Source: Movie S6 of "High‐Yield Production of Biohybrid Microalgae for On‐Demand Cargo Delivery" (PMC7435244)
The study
The authors coat living Chlamydomonas reinhardtii (wild type CC-125, a swimming green alga with two flagella, roughly spherical and about 10 µm across) with positively charged chitosan and chitosan-coated iron oxide nanoparticles. They test the coated algae as swimming carriers of the cancer drug doxorubicin, which is tied to the nanoparticles by a linker that UV light cuts.

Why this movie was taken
It belongs to the cell culture test of drug delivery. Coated algae were placed on a culture of SK-BR-3 human breast cancer cells. In this test, 365 nm UV light (45 mW/cm²) is given for 5 s to release the drug, then algae and cells are kept together for 2 h at 37 °C with occasional gentle shaking. The movie was taken after release; the exact delay is not stated. Single greyscale transmitted-light view with no fluorescence, so the drug itself is not visible. Labelled 'Real time'; no clock. Scale bar 25 µm.

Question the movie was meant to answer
After drug release, how do the coated algae move and where are they relative to the cancer cells?

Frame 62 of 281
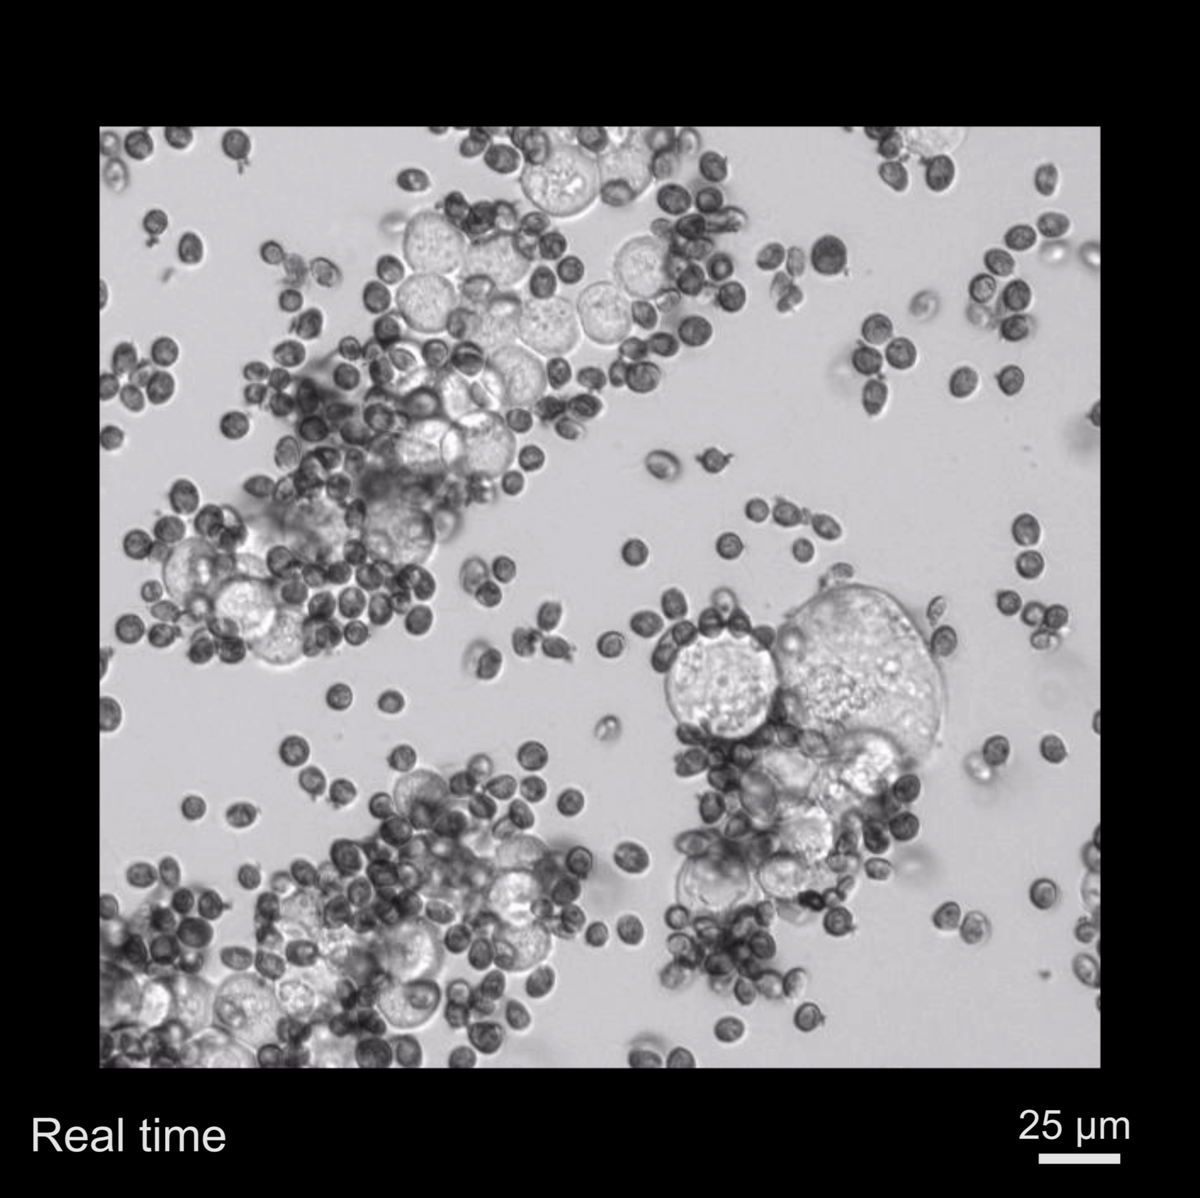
Two very different living cells share this dish. SK-BR-3 cancer cells form clusters of pale, granular, mostly rounded bodies about 20 µm across, with one swollen to about 50 µm that is probably a giant, possibly polyploid cell or a dying one. Around them lie *Chlamydomonas*, 8-10 µm across and dark because the large cup-shaped chloroplast absorbs light, perhaps helped by iron oxide in the coat. An uncoated alga normally swims at roughly 100 µm/s by beating two flagella in a breaststroke; here the flagella are not resolved. The movie tests whether coated algae still swim after UV has cut the drug linker, and whether they stay near their targets. Released doxorubicin would diffuse into cancer cells and act on DNA and topoisomerase II, usually over hours.

For now, algae crowd the cluster margins and several line the edge of one large round cancer cell, while others lie free, alone or in small groups. Positively charged chitosan could bind the negatively charged cancer cell surface and bridge algae together, but settling and trapping could give the same pattern, and incomplete separation after division could explain some pairs. Small projections on some algae may be coating aggregates. One frame cannot separate swimmers from stuck cells.

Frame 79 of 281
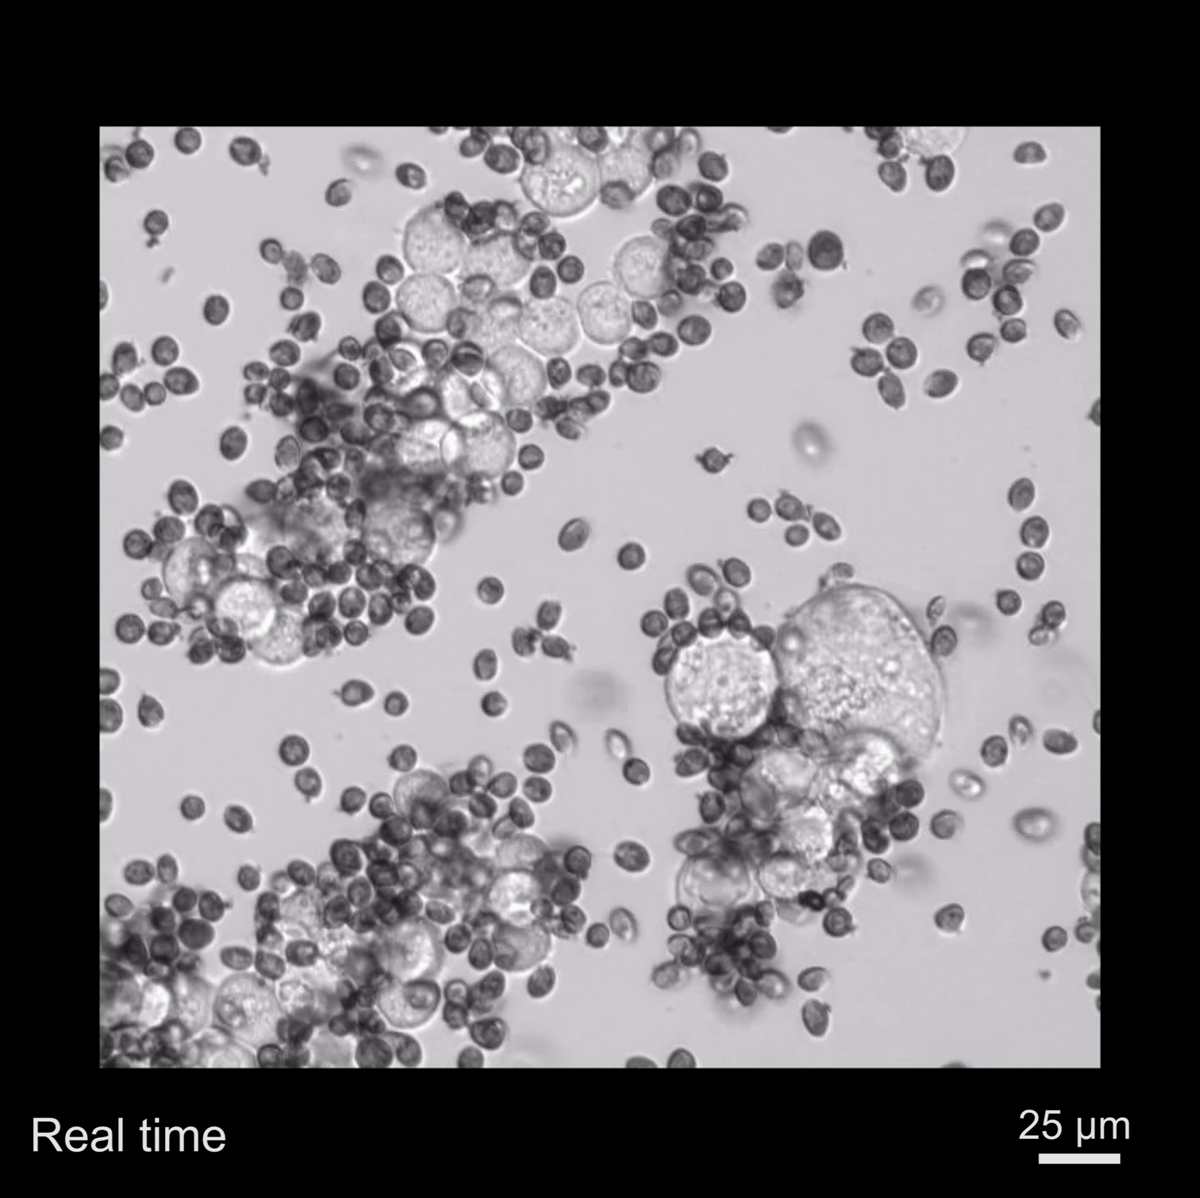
Some coated algae can still swim after drug release, while many others stay fixed. One free alga travels about 37 µm toward the large round cancer cell, ending beside the algae on its rim just as a second alga arrives after about 8 µm. Another nearby alga leaves the focal plane, so travel is three-dimensional. Flow would carry neighbours together, but these algae take different directions past motionless ones; beating flagella are the likely drive, so coat and UV have not disabled every cell. Without a frame rate, their speed remains unknown.

The algae lining that cancer cell, and most packed ones, hold position. Chitosan bridges, crowding or lost flagella could explain this, as could flagellar adhesion, which blue light promotes in uncoated *Chlamydomonas*. In a small free group, one alga pivots while its partners stay, suggesting a loose link. The two arrivals show encounter, not binding or attraction. The cancer cells show no visible change, as expected for slow-acting doxorubicin.

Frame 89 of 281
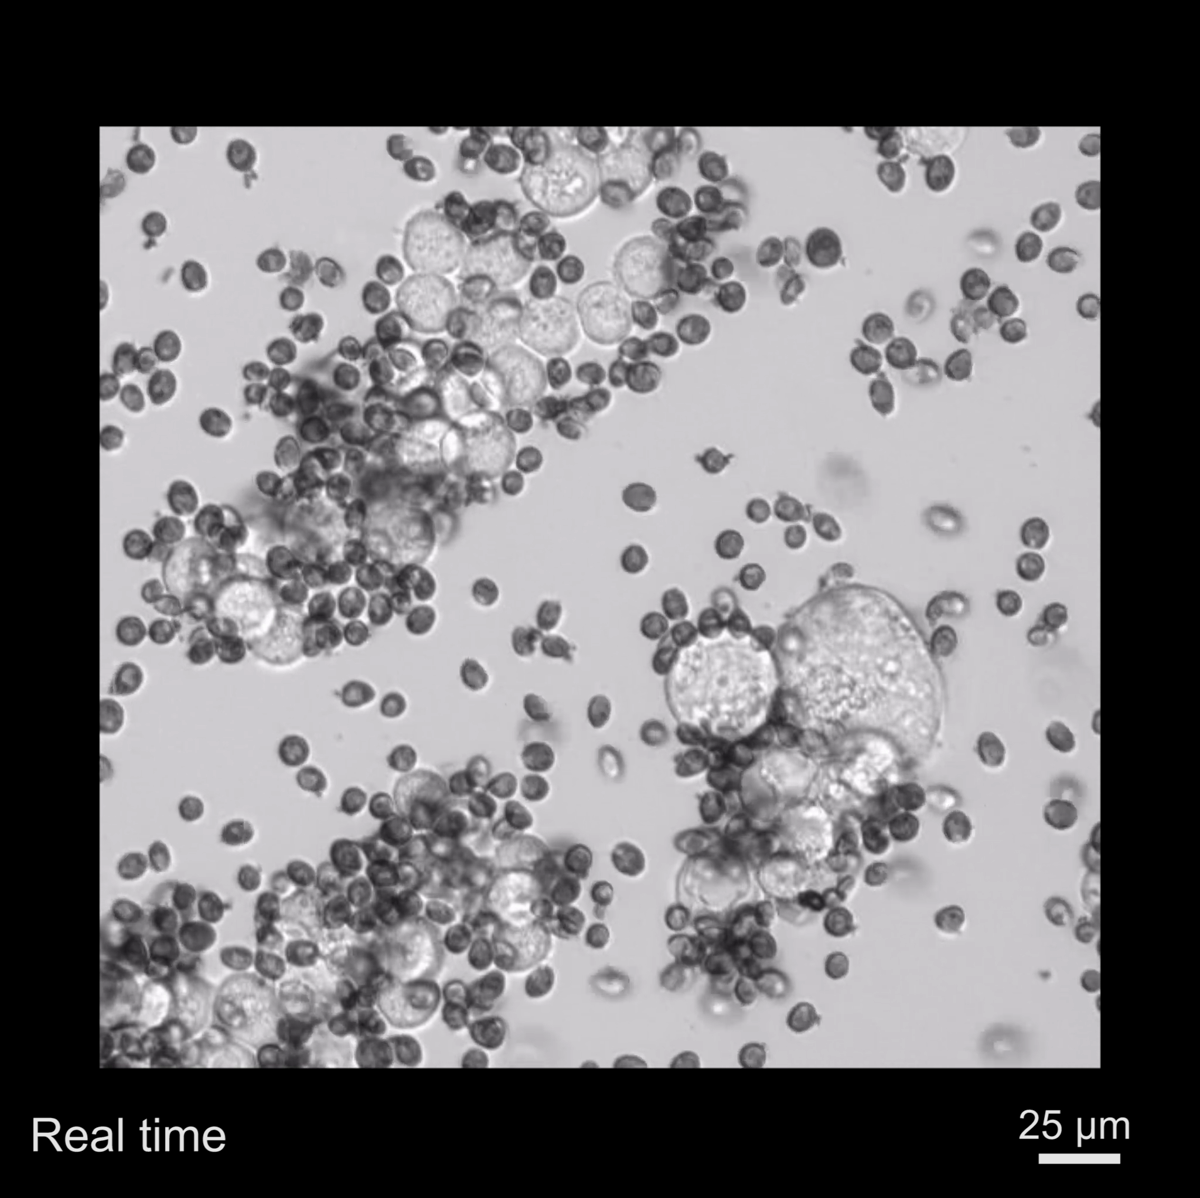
The coated algae's visit to the large round cancer cell proves brief. Two algae in the outer layer above its rim, probably the recent arrivals, move off again: one goes about 14 µm outward, the other about 5 µm sideways, mostly early on. Both had stopped outside the row of rim algae, so they never clearly touched the cancer cell. In other work, *Chlamydomonas* scatters off obstacles as its flagella push against them; that could explain this turnaround.

Passing close to other algae does not join them either. A swimmer that has only just come in from open medium skims a free pair at about touching distance and carries on, travelling about 25 µm and out of focus, while the pair stays put. Another free alga covers about 23 µm in a roughly opposite direction, which argues against flow. Meanwhile a blurred alga comes in from beyond the giant cell until its outline overlaps one on that margin. If playback is 25-30 frames per second, the two faster swimmers make about 60-75 µm/s, a guess that would mean only modest slowing.

The inner rim algae stay put, so holding seems stronger there, whether by chitosan, flagella or crowding. The cancer cells remain unchanged.

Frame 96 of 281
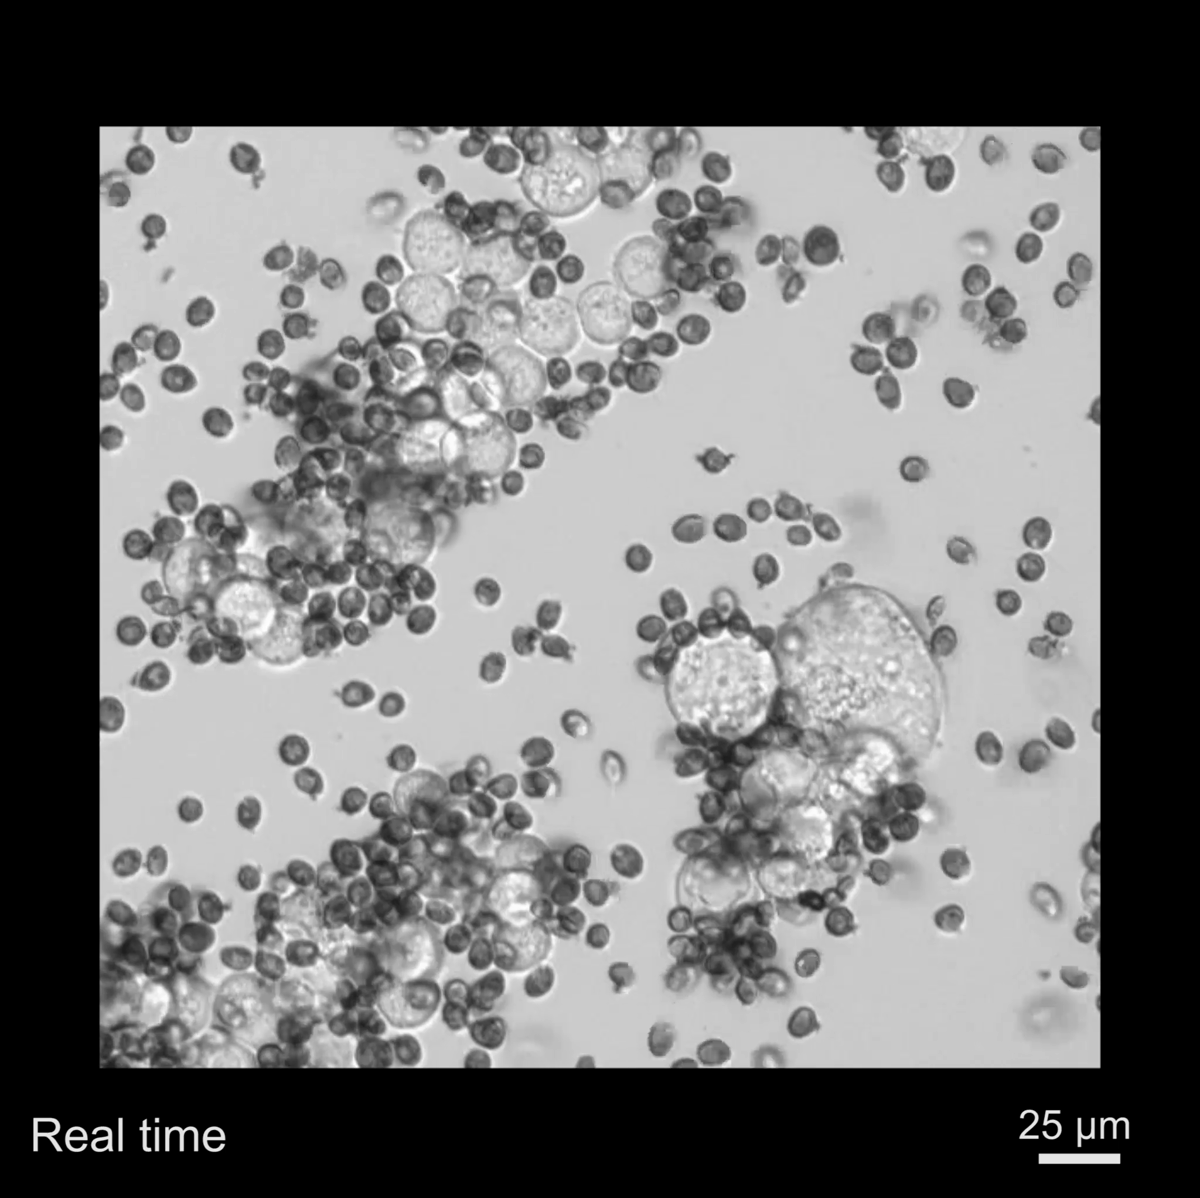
Coated algae both reach and leave cancer cells within this short interval, so the population near the targets keeps exchanging members. A free swimmer covers about 22 µm and ends against the flank of the round cancer cell, beside its rim algae. Meanwhile, an alga at the giant cell's margin swims about 17 µm away, leaving its neighbour behind. Any hold on that visitor was weak, if it was bound at all. The new arrival has only just made apparent contact, so capture cannot be judged.

Algae also meet one another: two separate swimmers each travel about 19 µm and finish beside another alga. Chance encounters like these could seed chitosan-bridged groups, but contact alone does not show sticking. Near the round cell, another alga blurs and disappears from focus, probably swimming vertically.

The paths diverge, favouring flagellar propulsion over flow. The rim row and packed algae stay fixed, and the cancer cells remain unchanged.

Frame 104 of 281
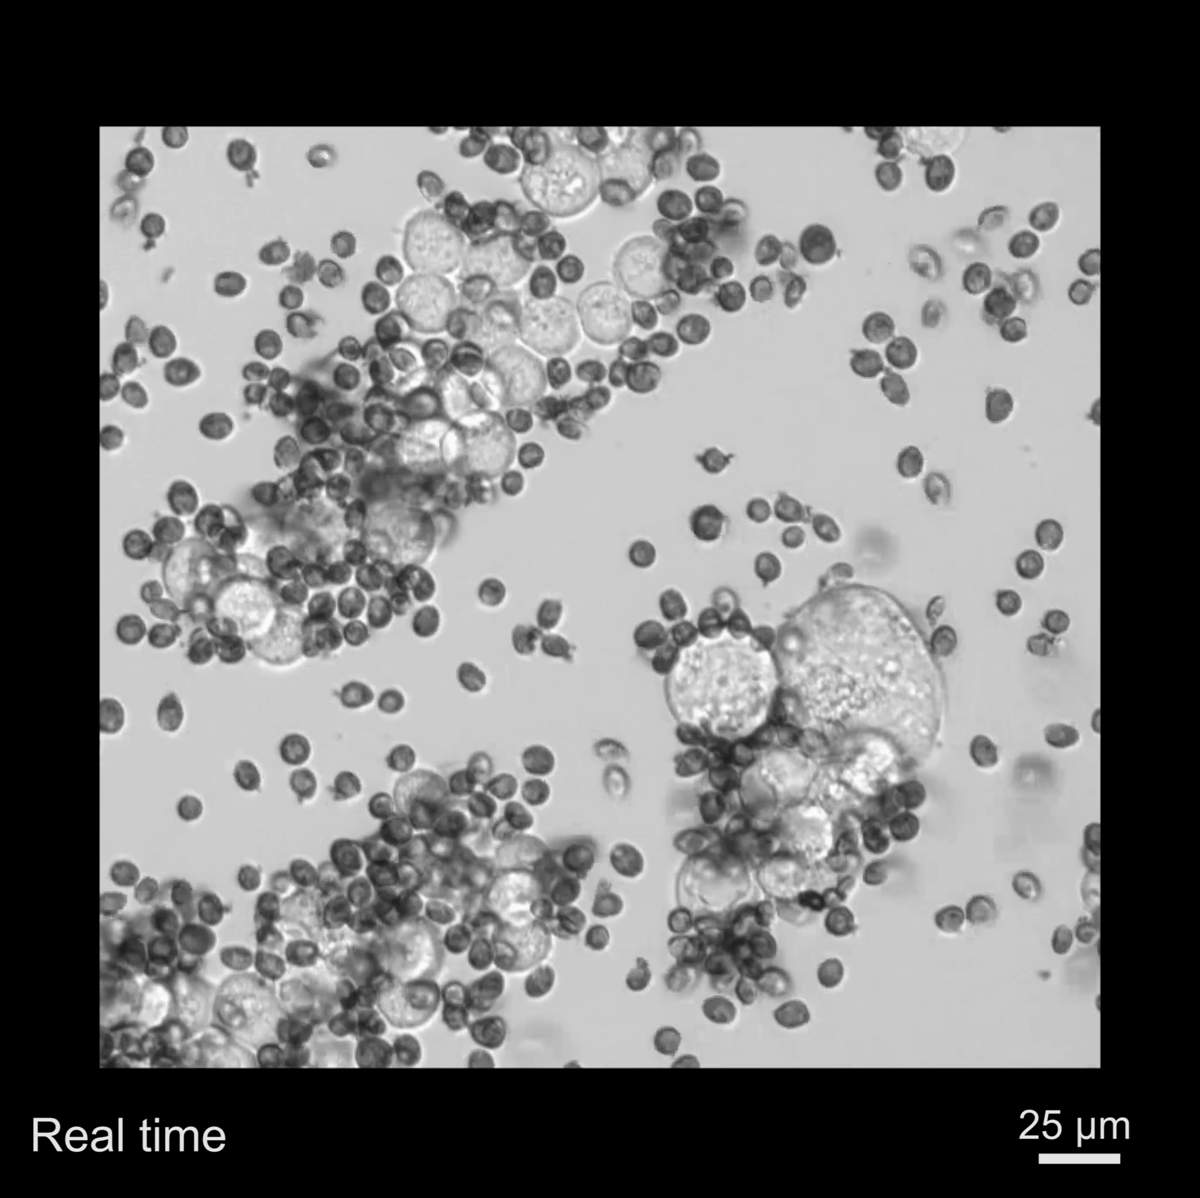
Swimming brings coated algae together repeatedly, but meeting does not mean sticking. Below the clump attached to the giant-cell cluster, two algae pass each other in nearly opposite directions, about 19 and 14 µm, coming within roughly half a cell width without joining. Flow could hardly drive that; each is probably propelled by its own flagella.

Elsewhere, one alga swims about 16 µm at a fairly steady pace and ends beside a motionless alga. Two neighbours above the round cancer cell converge until their outlines overlap, so they probably lie at different heights rather than fusing or mating. Whether either pair becomes chitosan-bridged remains open. Another alga, beyond the giant cell, blurs nearly in place as it leaves focus.

The recent arrival on the round cell's flank no longer holds its outer position; it may have left or slid over a rim neighbour. Either way, contact did not fix it there at once. The established rim algae stay put, and the cancer cells look unchanged.

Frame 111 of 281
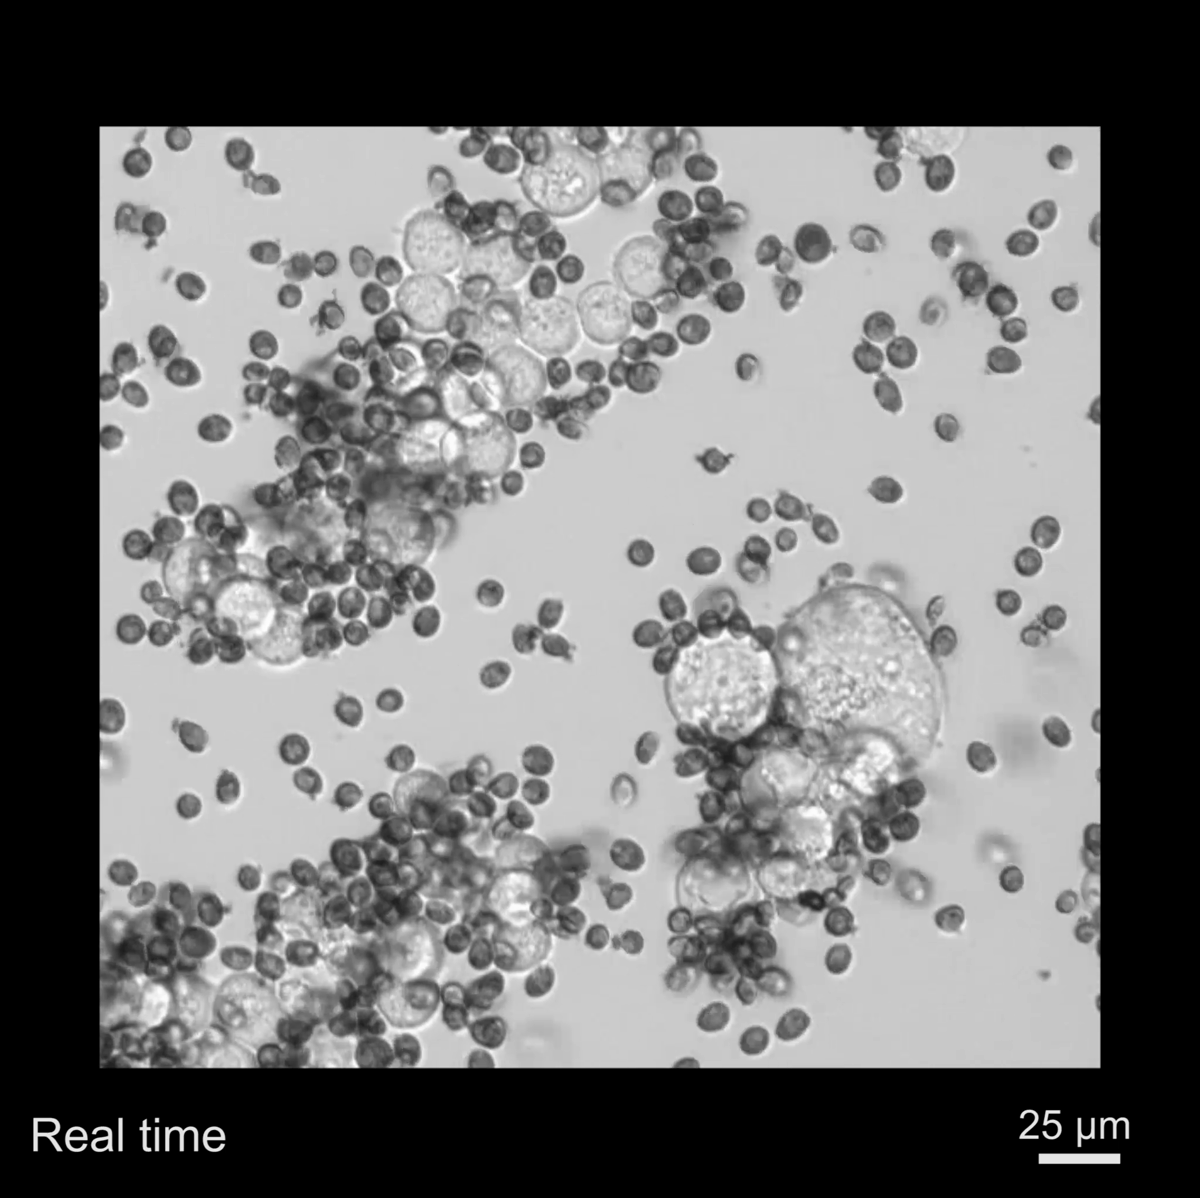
Algal encounters here mostly end in separation, so brief contact seems not to be enough for coated cells to bind. The overlapping pair above the round cancer cell comes apart: one alga travels about 12 µm away, while the other goes about 19 µm and overlaps a different alga. This supports the earlier reading that the two lay at different heights. Farther out, another pair also crosses, overlaps, then parts in roughly opposite directions (about 12 and 19 µm), with one partner sharpening as it rises or sinks into focus. Such crossings again point to flagella rather than flow.

One alga leaves the edge of the upper cancer-cell cluster and swims about 24 µm into open medium, so that margin also loses members.

A free group of four holds together, its outermost member turning only slightly. Chitosan bridging is possible, but so are sibling cells that have not fully separated, since *Chlamydomonas* often divides into four or more daughters. The inner rim row and the cancer cells show no clear change.

